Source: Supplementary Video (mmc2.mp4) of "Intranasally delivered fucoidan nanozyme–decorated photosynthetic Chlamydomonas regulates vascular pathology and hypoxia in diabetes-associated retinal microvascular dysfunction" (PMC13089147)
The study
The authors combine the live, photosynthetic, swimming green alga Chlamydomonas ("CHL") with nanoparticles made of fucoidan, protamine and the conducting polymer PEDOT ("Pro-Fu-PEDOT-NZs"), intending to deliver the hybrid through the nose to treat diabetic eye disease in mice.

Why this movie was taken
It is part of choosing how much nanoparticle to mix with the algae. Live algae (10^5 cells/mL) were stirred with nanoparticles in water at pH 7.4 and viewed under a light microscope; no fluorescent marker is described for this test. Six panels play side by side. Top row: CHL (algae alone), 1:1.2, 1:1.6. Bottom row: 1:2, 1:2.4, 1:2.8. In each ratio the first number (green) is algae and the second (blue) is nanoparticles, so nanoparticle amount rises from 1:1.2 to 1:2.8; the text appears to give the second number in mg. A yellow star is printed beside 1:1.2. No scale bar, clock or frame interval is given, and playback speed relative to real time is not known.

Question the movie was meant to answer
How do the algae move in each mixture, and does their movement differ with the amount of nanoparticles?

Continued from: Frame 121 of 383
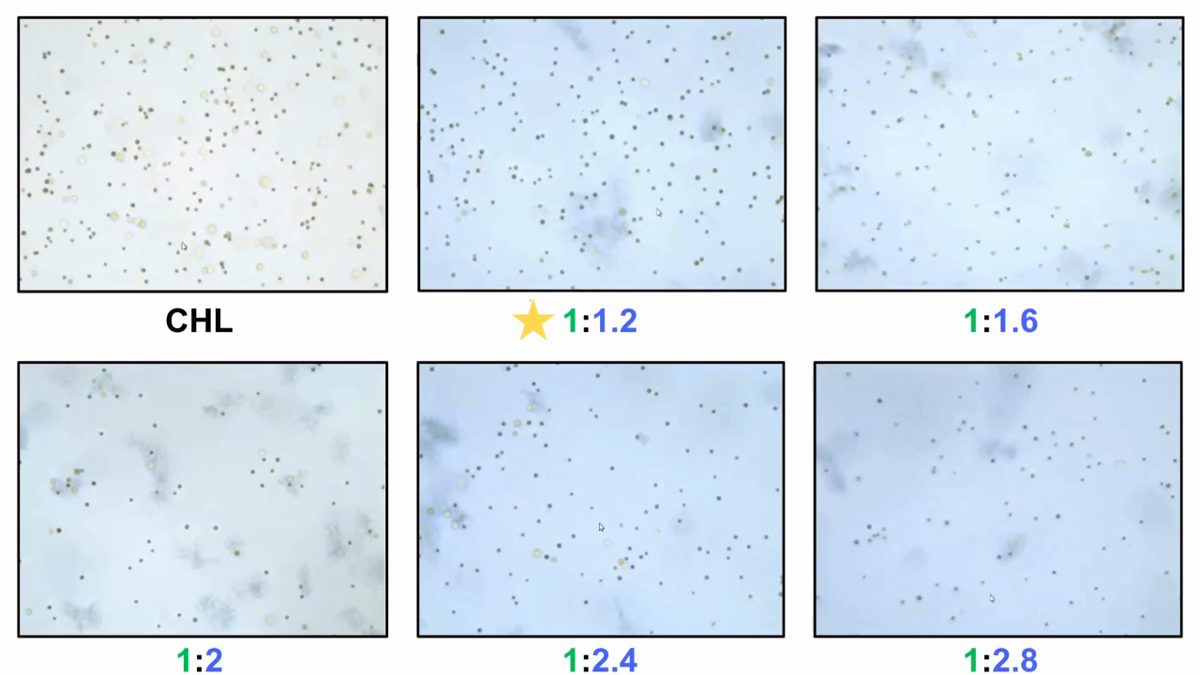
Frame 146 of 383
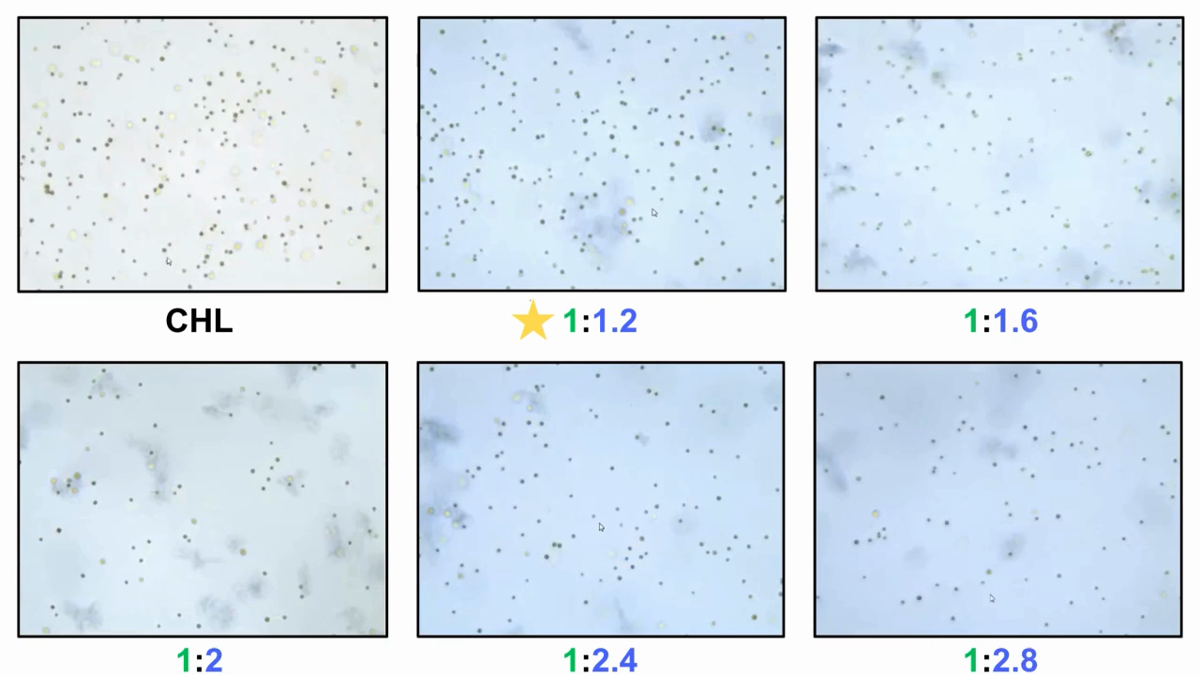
Even at the highest dose some algae are still swimming: at 1:2.8 one cell travels about eight body lengths in a continuous path, and the small group near one edge opens up as cells shift by different amounts and a pale, bright-centred one appears nearby, while other cells hold position. Flagellar propulsion through depth fits this selective change better than flow. At 1:2.4 most of the pale cells that had just arrived are gone and the group beside the upper aggregate has regrouped, supporting a motile minority among fixed cells.

The algae alone still redistribute most widely, yet a tight group near one edge persists through several updates. Some unloaded cells therefore probably rest on the glass or adhere to each other.

At 1:1.2 the pointer has moved, confirming that its many stationary cells are truly still, although a few swim up to six body lengths. A bright-centred cell appears beside the large aggregate, but on the opposite side from the earlier one, so it is probably another cell passing at a different depth. At 1:2 free cells regroup while most aggregate-bound ones stay. At 1:1.6 most cells are fixed, yet one swims about eight body lengths.

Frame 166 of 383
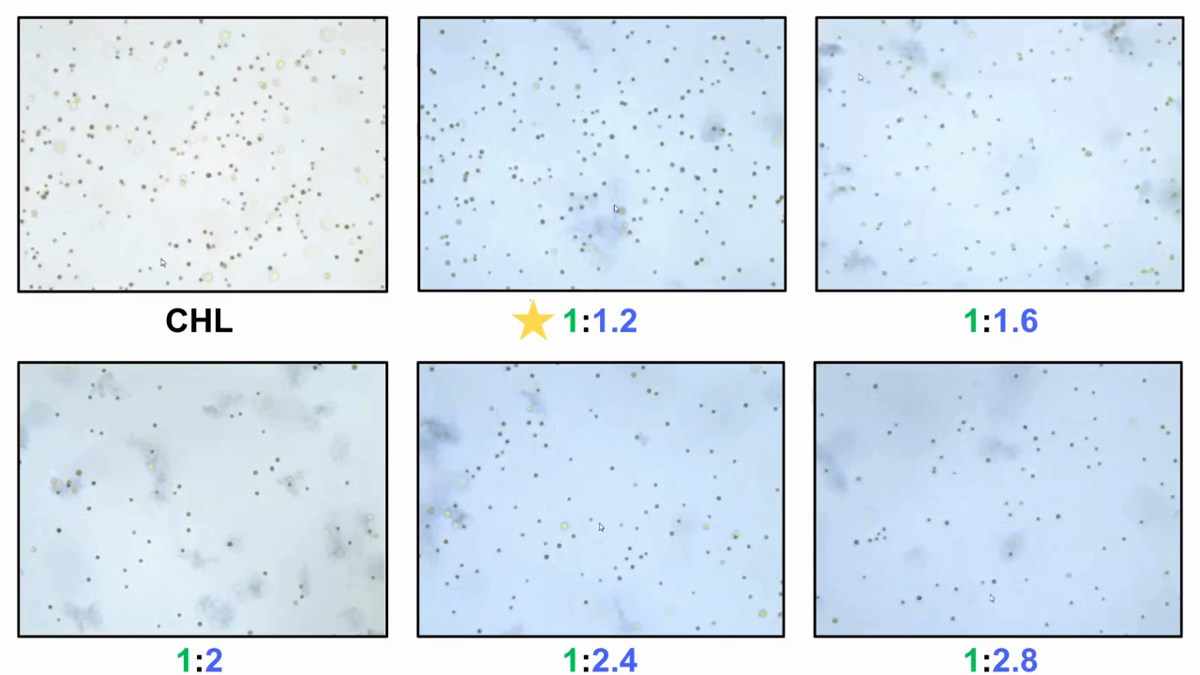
Motile algae persist at 1:2.8, where the small group near one edge closes up again: the bright-centred cell is gone and sharp cells now form a short row there. A swimmer may have dropped back into focus to join its neighbours, though I cannot confirm it is the same cell. Opening and then regrouping argues against permanent clumping at that spot.

At 1:2.4 one cell swims about nine body lengths past fixed neighbours, the longest run in any mixture so far. The pale cells near the upper aggregate have largely disappeared, while a bright-centred cell appears near the middle and others toward the opposite side, again supporting a swimming minority moving between depths.

The algae alone continue to reshuffle over successive updates, and their tight edge group loosens, favouring temporary contact or resting over lasting adhesion. At 1:2 free cells regroup near the middle and right of centre while most of those on aggregates remain. Most cells at 1:1.2 and 1:1.6 hold position, although a few swim about five to seven body lengths in each, so the starred mixture does not visibly match the control's motility here.

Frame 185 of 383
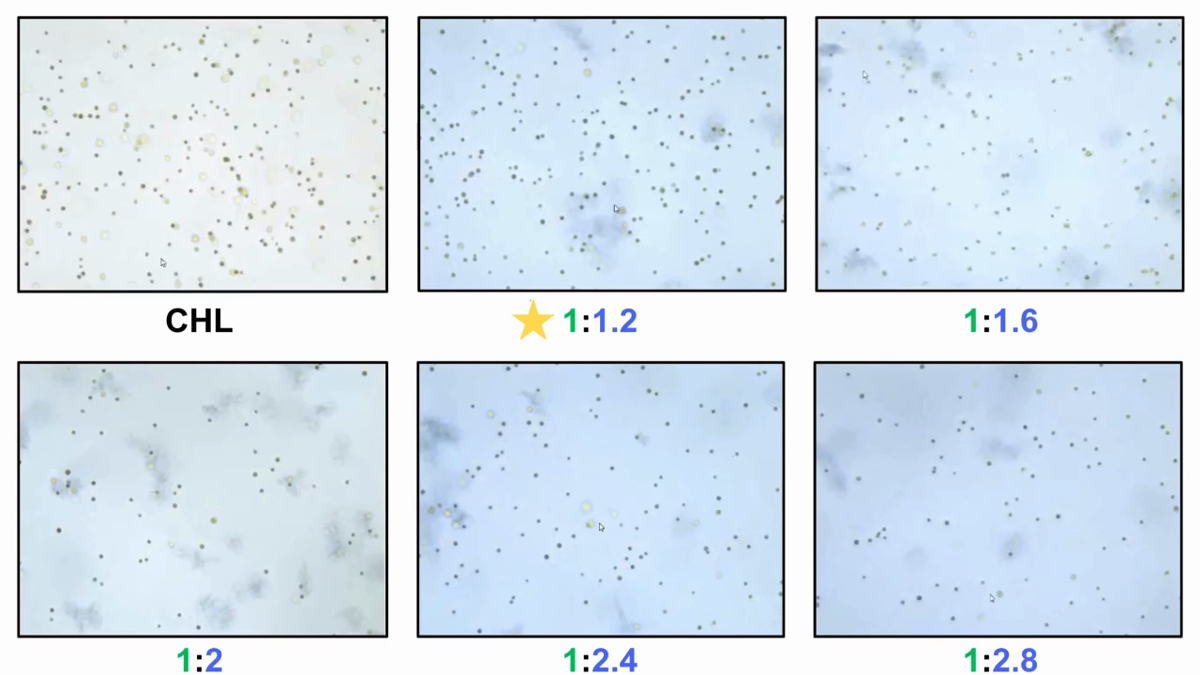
Swimming cells continue to turn over in the algae alone, where the diagonal string of cells right of centre breaks up and a looser, roughly vertical grouping forms nearer the middle. These groupings last only a few updates, which again fits brief encounters or overlap in depth, although a small group near one edge changes much less.

At 1:2.4 the motile minority is clearer: the bright-centred cell near the middle swims inward, growing larger and paler, as a second one comes up close to it, while sharp neighbours hold position. Such gradual blurring along a path is what a swimmer leaving the focal plane should show. At 1:2.8 the short row stays closed, so its cells may now be resting or adhering, but other cells there move three or four body lengths.

At 1:2 free cells regroup near the middle. Most aggregate-bound cells stay, but one large cell creeps along the upper margin of the left-hand aggregate toward its edge, so contact with a clump need not hold a cell firmly. At 1:1.2 one cell advances two or three body lengths and turns bright-centred among mostly fixed neighbours. At 1:1.6 most sharp cells remain still, with only a few swimmers.

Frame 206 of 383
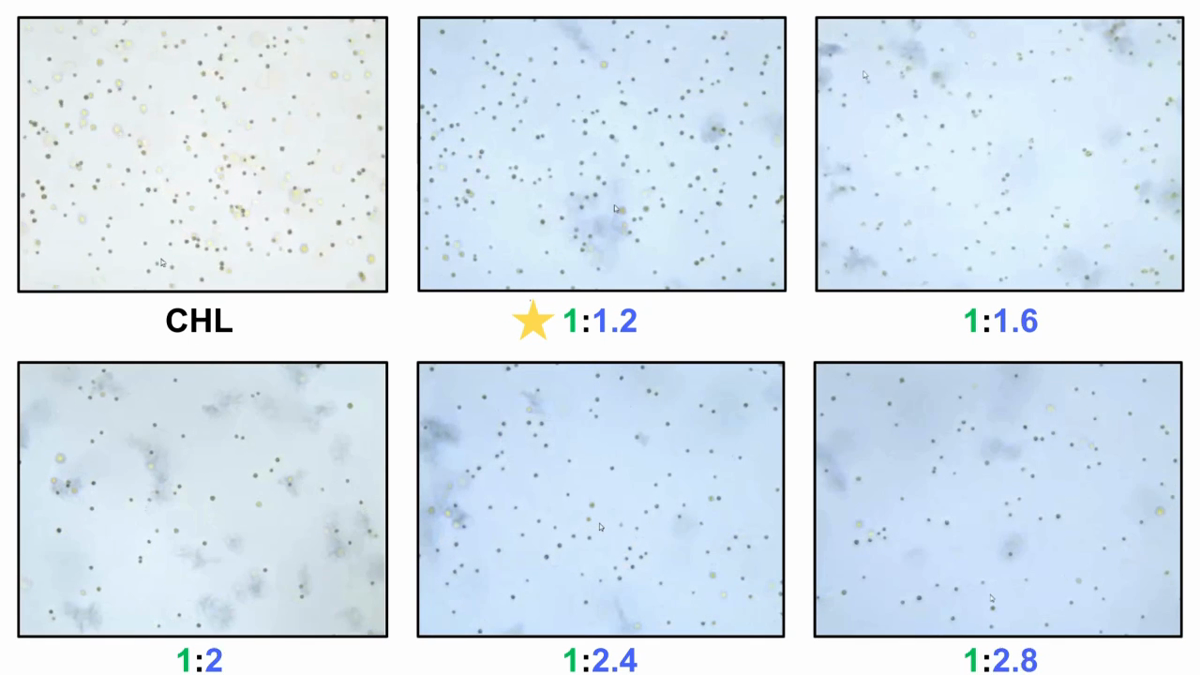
Two algae at 1:2 show that neither coating nor contact with a clump need stop swimming. One free cell enters near a corner and advances inward by about six body lengths over successive updates. Another, a large cell that had been on the left-hand aggregate, leaves it, moves away and turns bright-centred as it goes out of focus. The aggregates and the remaining cells on them stay put, so these tracks point to beating flagella rather than flow, and that cell's contact with the clump was reversible.

The algae alone keep reshuffling, and a small cluster gathers right of centre.

At 1:2.4 the two large pale cells near the middle shrink into sharp, dark cells close to where they were, so they have come back into focus rather than left. At 1:2.8 the short row loosens as pale cells appear beside it, which weakens my suggestion that it was resting or adhering. At 1:1.2 the bright-centred cell advances two or three body lengths, and at 1:1.6 one cell swims about six, both among mostly fixed neighbours. Faint new patches show up in several mixtures, but compression could reveal them, so they are not evidence of fresh clumping.

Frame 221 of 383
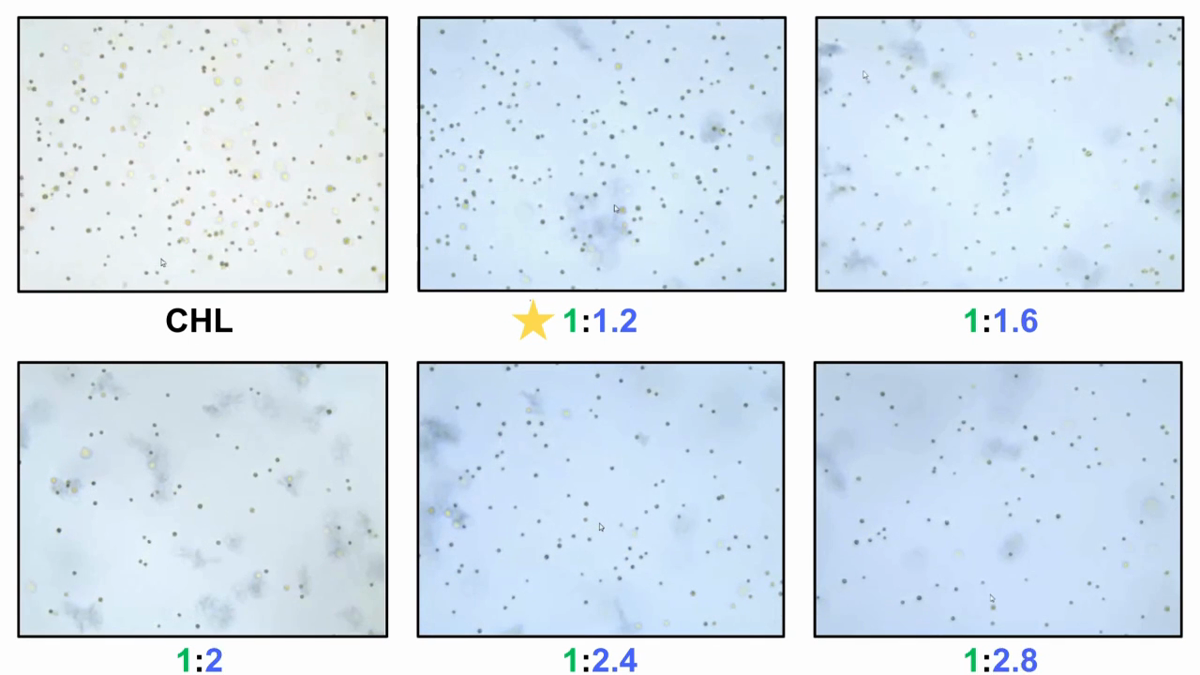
Two free algae at 1:2 are swimming in opposite directions, which shared flow could not produce. The bright-centred cell that left the left-hand aggregate advances about four body lengths inward, while the sharp swimmer that entered near the opposite corner travels about as far toward it, in small successive steps. The aggregates and most cells on them stay put, so directed flagellar swimming clearly survives in uncaptured cells here, including one that had recently been on a clump.

The algae alone keep changing in the same small, individual steps. One picture, at frame 216, differs more from the one before than usual, about as much as when a single picture is skipped. Most cells can still be matched on either side of it and carry on afterward, so swimming was continuous and this was neither a burst nor a replay.

At 1:2.8 a bright-centred cell near the edge broadens and fades, as expected if it is swimming out of focus. Pale cells turn over at 1:2.4, and at 1:1.2 several cells move up to about four body lengths, among mostly fixed neighbours. At 1:1.6 sharp cells stay still or shift by no more than about two body lengths.

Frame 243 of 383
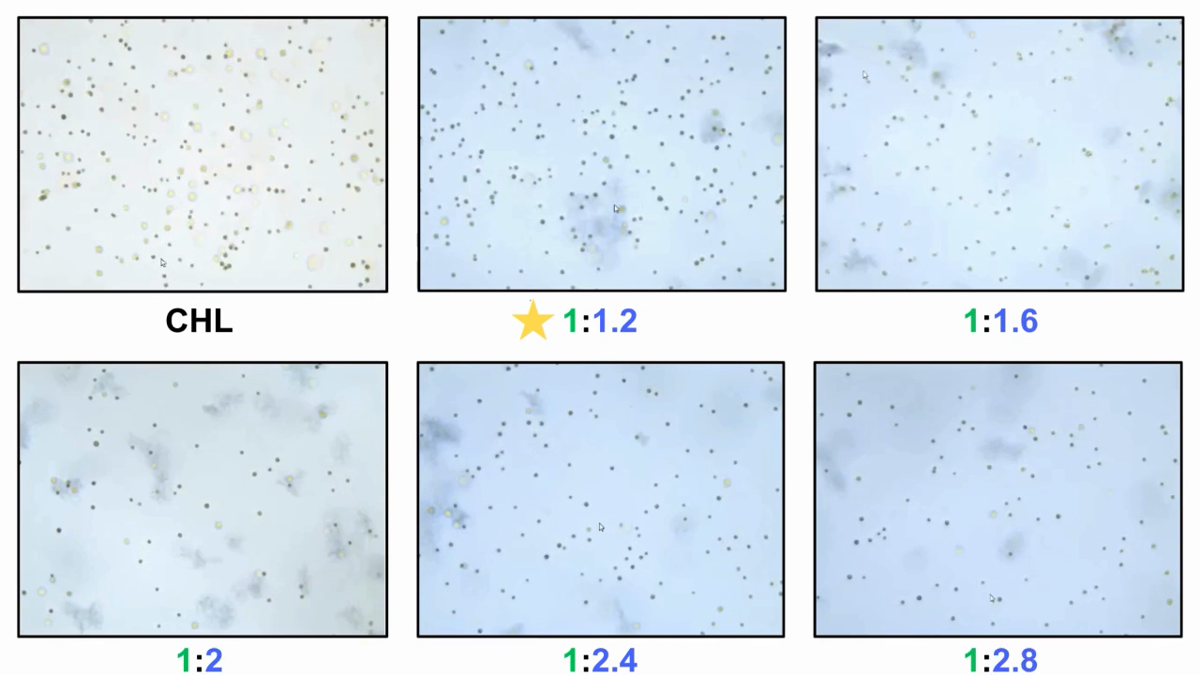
The algae alone continue their gradual, independent rearrangement. Over successive updates, cells gather near one edge and form a compact group below the middle of the field, while neighbours move differently, which flagellar swimming explains better than flow. One large, defocused cell shifts only about a body length throughout, so some unloaded cells are probably resting too, perhaps near another glass surface.

At 1:2, the sharp swimmer followed last time advances only one or two body lengths more, turns pale and then lingers over a faint aggregate. It may have slowed, changed depth or been loosely caught. The bright-centred swimmer that came from the left-hand aggregate returns to focus as it moves on. The small group near the middle loosens, so free cells are still moving.

At 1:2.8, the large, fading cell near the edge disappears and bright-centred cells appear mid-field, again probably swimmers changing depth. At 1:2.4 two cells swim about seven body lengths, and at 1:1.2 one covers about six, among mostly fixed ones. At 1:1.6 most sharp cells remain still while a few move about four body lengths, so the doses still do not rank simply.

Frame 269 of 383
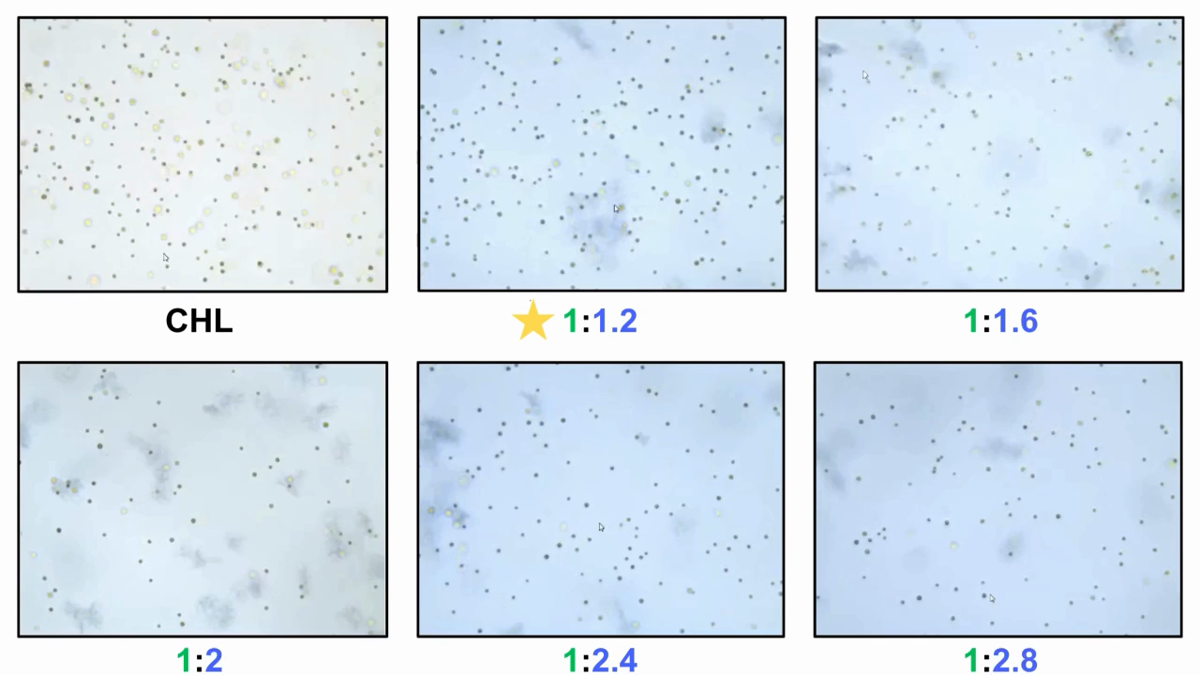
The algae alone keep swimming independently: the compact group below the middle of the field disperses over successive updates, so it was a brief encounter rather than lasting adhesion. The large, defocused cell near the field's edge hardly travels but broadens into a very faint disc, so it is probably moving deeper, while a sharp neighbour beside it turns bright-centred. Slow changes of depth therefore go on alongside faster swimming across the field.

At 1:2, the swimmer lingering over an upper aggregate comes back into focus and moves off it by one or two body lengths. That makes firm capture unlikely, although most cells on other aggregates stay put. Free cells near the middle regroup.

At 1:2.4 the bright-centred cell toward one side disappears, and two cells swim seven or eight body lengths. At 1:2.8 one cell covers about six body lengths while a small group near one edge tightens. A few cells at 1:1.2 move five or six body lengths. At 1:1.6 most sharp cells remain still, but one swims about six body lengths. A motile minority therefore persists in each of these four mixtures, and dose and motility still do not line up.

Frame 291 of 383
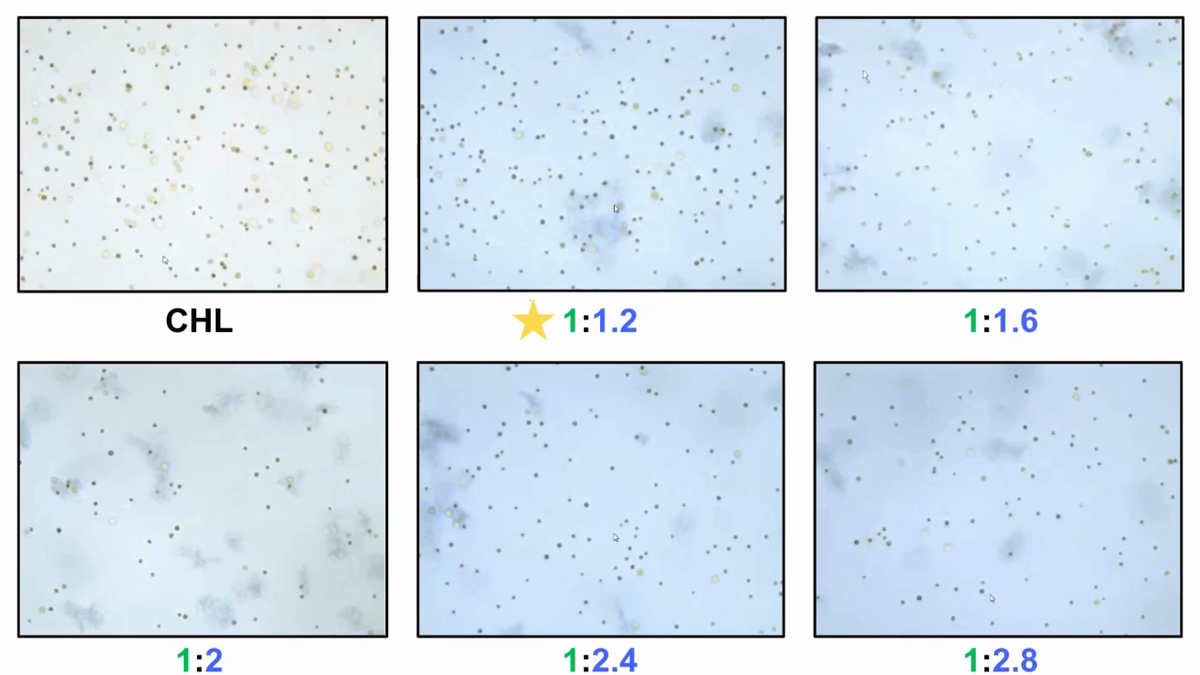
The algae alone keep swimming independently. A row of cells in the upper part of the field persists through most of the interval, then spreads into a looser group with more bright-centred cells, as expected if members separate in depth. A large, defocused cell near the lower edge creeps only about a body length, so slow or resting cells still share the field with swimmers.

At 1:2, the alga that had moved off the upper aggregate turns and comes back over it, a path of two or three body lengths. A pale cell above it comes into sharp focus as it nears the focal plane. Leaving and returning favours a free or loosely tethered cell over firm capture. Most aggregate-bound cells remain fixed.

The pointer moves at 1:2.4, confirming that its many fixed cells are truly still, yet one cell there swims about six body lengths. At 1:2.8 another swims about as far, the small group near one edge rearranges and bright-centred cells appear elsewhere. Sharp cells at 1:1.6 mostly hold position, with two moving about five body lengths, while at 1:1.2 a few cells travel five to seven.

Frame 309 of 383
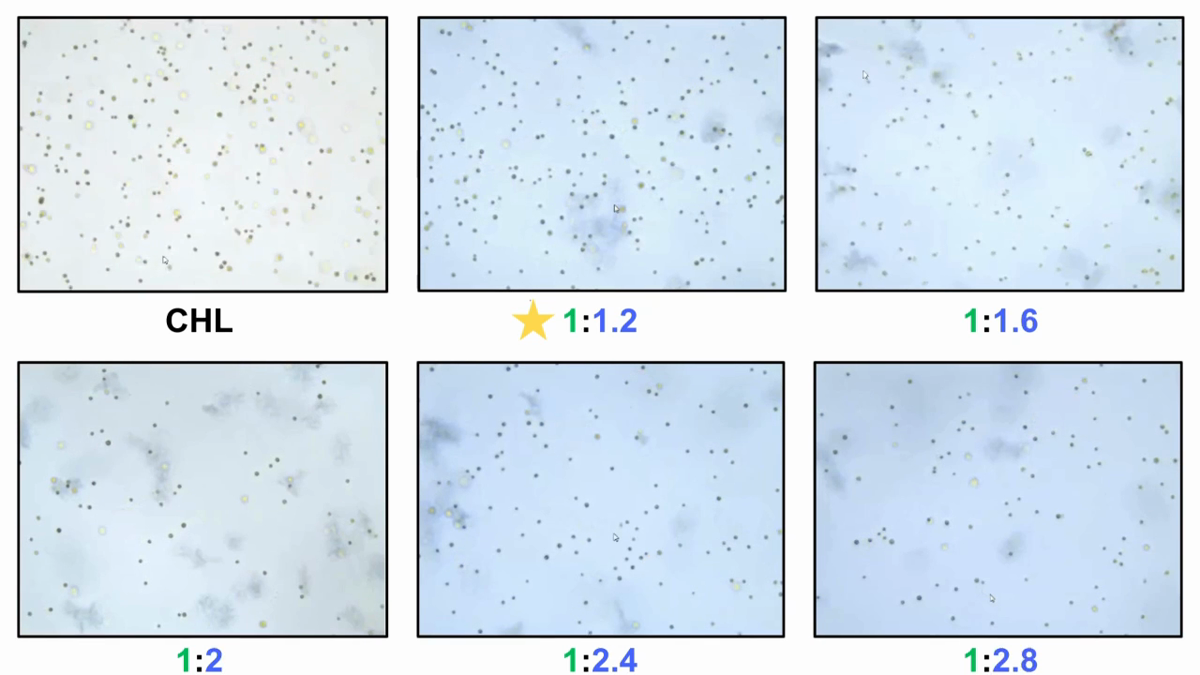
The algae alone keep swimming independently. Upper groups re-form with different neighbours, and late in the interval a short row gathers below the middle of the field. A small knot of cells just below that row stays together throughout, so brief adhesion or resting probably coexists with free swimming even without nanoparticles.

At 1:2, the alga that had lingered around the upper aggregate now swims clear of it, moving two or three body lengths away toward a neighbour. It has therefore paused there, turned and left, which points to weak or no capture at that clump. Bright-centred cells appear right of centre and in the lower left, probably swimmers leaving the focal plane, while the close pair near the middle reorients. Most cells on other aggregates still stay.

At 1:2.8 a large bright-centred cell appears mid-field and two cells swim about six body lengths. At 1:2.4 another bright-centred cell shows near the lower corner and one sharp cell covers about seven. At 1:1.2 a few move four or five body lengths. Most neighbours stay fixed in each, as do most sharp cells at 1:1.6, so these mixtures still hold a motile minority among stationary cells.

